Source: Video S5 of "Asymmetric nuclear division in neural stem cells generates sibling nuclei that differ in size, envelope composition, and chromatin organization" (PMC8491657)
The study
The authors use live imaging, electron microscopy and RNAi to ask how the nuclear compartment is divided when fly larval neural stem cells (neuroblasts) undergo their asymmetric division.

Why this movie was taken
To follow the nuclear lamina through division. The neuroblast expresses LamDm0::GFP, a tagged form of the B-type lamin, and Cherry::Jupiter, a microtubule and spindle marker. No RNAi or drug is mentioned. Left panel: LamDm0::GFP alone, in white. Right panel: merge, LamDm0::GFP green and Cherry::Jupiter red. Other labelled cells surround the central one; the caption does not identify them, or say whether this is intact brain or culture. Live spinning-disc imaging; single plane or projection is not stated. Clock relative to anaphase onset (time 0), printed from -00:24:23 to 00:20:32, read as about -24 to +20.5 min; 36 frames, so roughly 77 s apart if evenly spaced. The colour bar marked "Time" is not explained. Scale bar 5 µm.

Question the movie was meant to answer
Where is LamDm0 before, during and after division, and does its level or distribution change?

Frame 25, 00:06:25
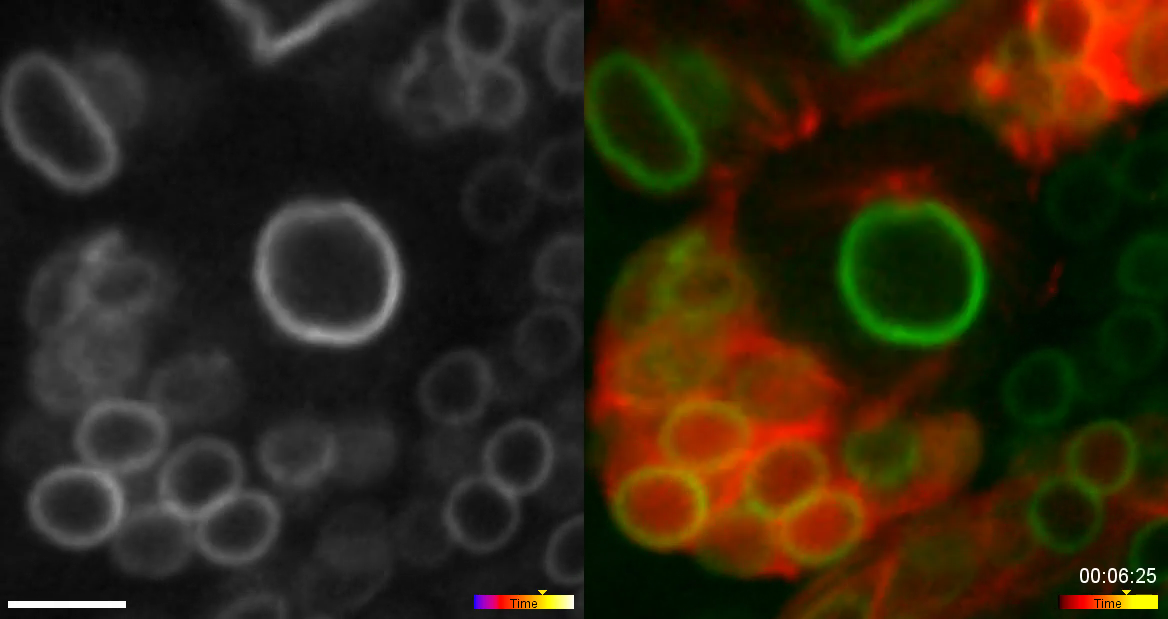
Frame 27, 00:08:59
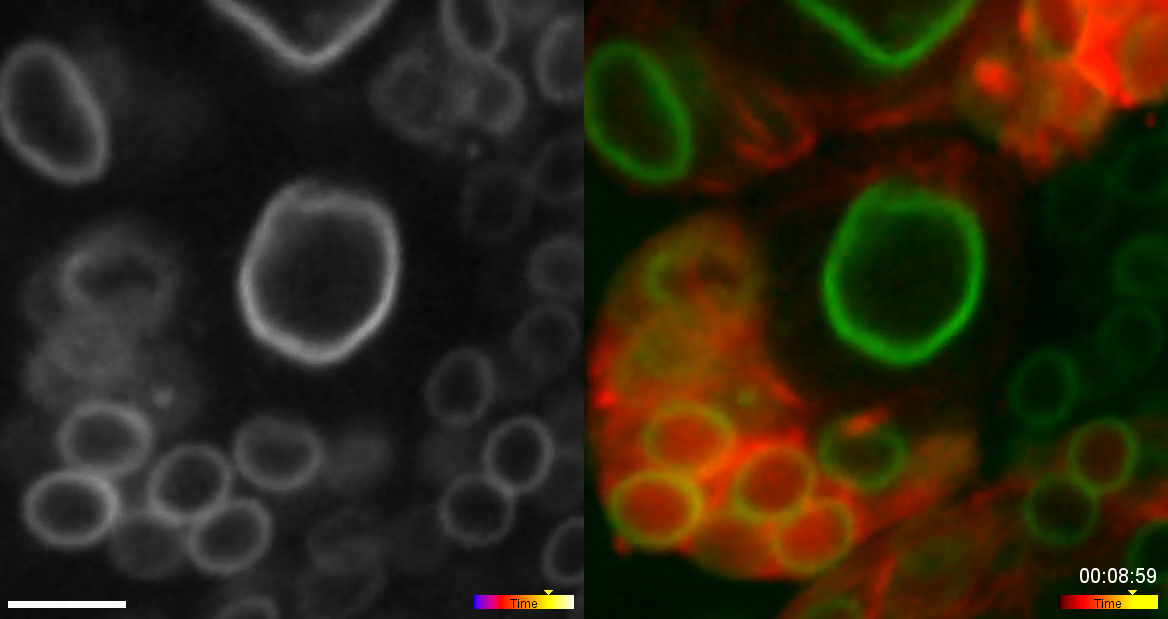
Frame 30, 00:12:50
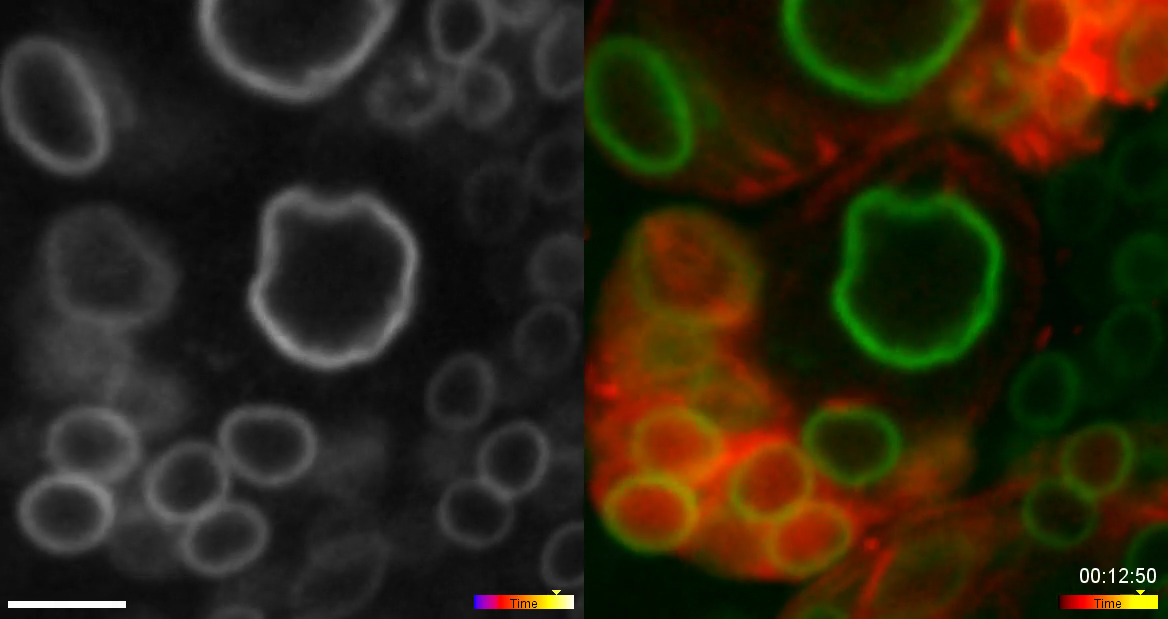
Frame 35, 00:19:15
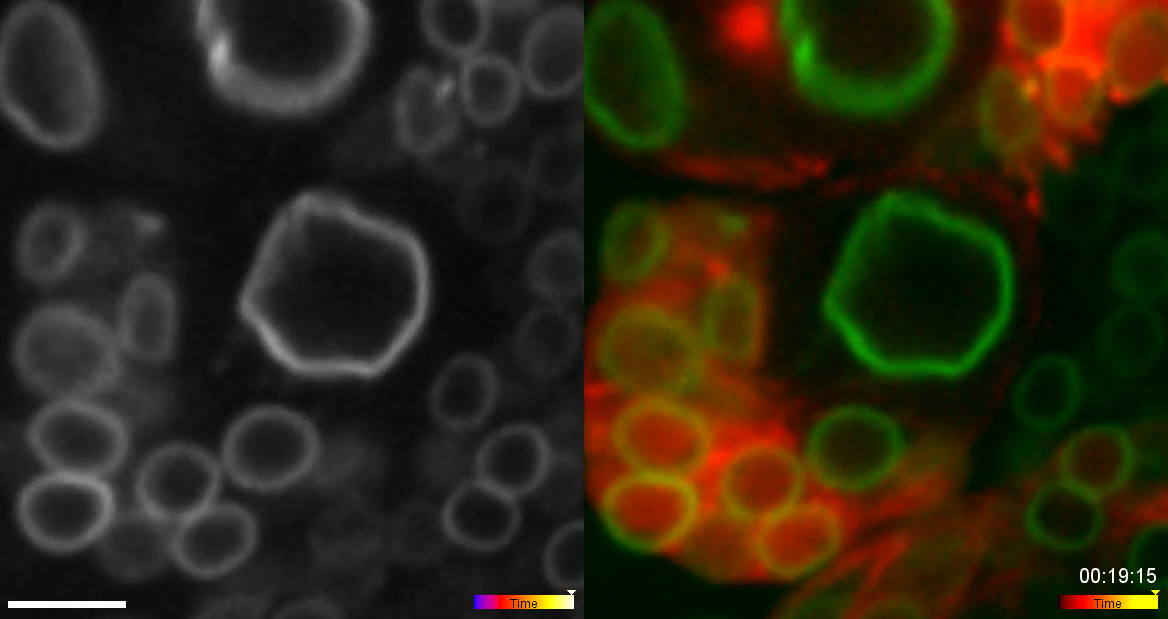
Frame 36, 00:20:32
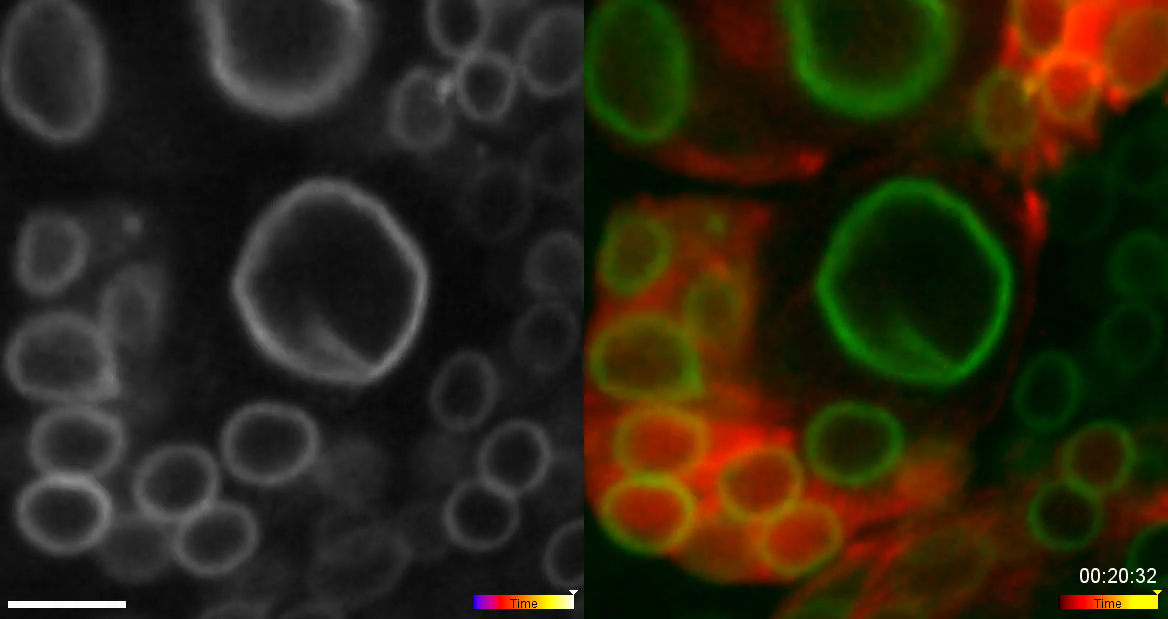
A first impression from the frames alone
A progeny cell also divides inside a dim lamin shell, but into two similar nuclei. Seen: from 10:16 a Jupiter bar crosses the nucleus; at 12:50 a dim LamDm0 rim encloses opposed Jupiter foci; at 14:07-15:24 the rim is drawn out to about 9-10 µm; by 16:41 two small rings flank a thick Jupiter bundle. The shell is hazy throughout. Inference: a persisting lamina may be shared across the lineage, so that a near-equal division gives an internal comparison for what makes the neuroblast's nuclei unequal. Cell identity is a guess from size and position.

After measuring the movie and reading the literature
Small daughter cell keeps lamin until anaphase onset
In one cell of one fly brain movie, a small cell beside the stem cell divides into two similar nuclei with a weak ring of lamin around its spindle up to about the start of anaphase, but whether that ring survives while the cell stretches cannot be told from this one hazy plane.

What cannot be shown comes first. No marker identifies the cell, no z-stack or membrane label separates lamina from cytoplasm, and the available test for a shell persisting through anaphase came out against it or undecided. Everything below is one cell in one movie.

Beside the filmed neuroblast, in the Jupiter-rich cluster, one small cell divides. A spindle crosses its nucleus at 10:16-11:33, two polar foci face each other at 12:50, the cell stretches at 14:07-15:24, and by 16:41 two small rings flank a midzone bundle. The two nuclei have similar sections, diameter ratio about 1.0 in three frames and 1.2 in the last. Size, place and equal outcome make a ganglion mother cell likely, not proven.

Up to about anaphase onset there is a lamin rim. In 3 of 3 frames (28-30) GFP at the rim is 1.6-2.1 times the lumen while Jupiter is flat or lower. Against this, Jupiter also rises on some upper rays, two rays at frame 30 put the rim almost at the cell edge, and GFP already correlates with Jupiter at 0.7-0.8. The rim is about two thirds of the nucleus seen there at frame 20, but the cluster jumps at frame 21, so continuity is not certain.

In the two elongated frames, 0 of 2 show a whole rim above the lumen (0.89, 0.82). The same kind of mask finds the neuroblast's rim readily in metaphase and anaphase. One lower-left wall stays as thin as the neuroblast's, but it abuts a hazy neighbour. On the free side GFP hardly exceeds the lumen, and the polar caps coincide with Jupiter at the cell edge. Cytoplasmic LamDm0 explains much of that outline.

In Figure 2, the supplement legends and the passages read, the source paper describes neuroblast mitosis and the newborn ganglion mother cell, not this division. It already has an equal-nuclei comparison using Latrunculin, so the proposed internal comparison is largely pre-empted, and nothing here tests what makes nuclei unequal. The nearest opened paper follows the envelope of a ganglion mother cell in fused cells, where the boundary turns diffuse in anaphase. What is left as new is one unfused small cell. Because small spermatocytes lose the envelope, a test in marked cells is worthwhile.

Five other movies gave no comparable division in sampled frames. Verdict: an equal small-cell division with a lamin rim to about anaphase onset; a shell shared out through anaphase remains possible (35%) but unshown.

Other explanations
1. Cytoplasmic LamDm0 around a spindle/chromatin zone, no true lamina. For: f31-32 rim no brighter than lumen, correlation with Jupiter 0.82 at f31 and already 0.80 at f28, pole caps coincide with Jupiter, some f28-29 rays show Jupiter rising too. Against at f28-30: GFP rises much more than Jupiter. Likelihood about 25% at f28-30, 50-55% at f31-32.
2. Outline made by overlapping cells or a focus shift. For: hazy nucleus abuts the crisp wall; abrupt change at f20-21. Against: spindle, midzone bundle and two rings share one axis within the outline. About 10%.
3. Channel bleed-through. The neuroblast rim adds about 7 red levels for about 95 green. Under 3%.
4. Another small progenitor, not a GMC. No marker; about 10%.
5. UAS overexpression makes lamin linger. Cannot be excluded; the paper's endogenous staining (Fig 2D-E) is of neuroblasts.

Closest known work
Nearest, opened at passages: PMC9485224. Same two reporters; Lamin::GFP around the mitotic neuroblast spindle, and in neuroblast-GMC hybrids the separation between neuroblast and introduced GMC envelope becomes diffuse during anaphase. Left as new: a natural, unfused small-cell division, n = 1.
PMC8491657 (source, opened): same reporter, reduced but persistent lamina in the neuroblast; unequal nuclei.
PMC5004606 (opened at passages): B-type lamin on the spindle envelope in male meiosis I; cites Katsani 2008 for larval neuroblasts; secondary spermatocytes and S2 cells break down the envelope, with small size suggested as a reason.
PMC11586520 (abstract only): germline stem cells divide with an intact permeable lamina.
PMC11379398 (opened at passages): nothing on GMC mitosis found.
Katsani 2008 itself was not found.

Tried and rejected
Polar rim search mis-tracked the small daughters and the interphase neighbour (rim/lumen near 1 for plain rings); not used. Jupiter-normalised map shows a rim at f28-30 but mainly the lower-left wall at f31-32. Rays that jumped to the neuroblast (peaks beyond about 5 µm) or failed to find an edge were ignored. Ellipses were placed by eye and are least reliable at f31-32; the same ellipse test gives a neuroblast rim of 37 over lumen 12 at f20 and 31 over 13 at f21, so it can find a persisting rim. A second dividing small cell was sought in other movies and not found.

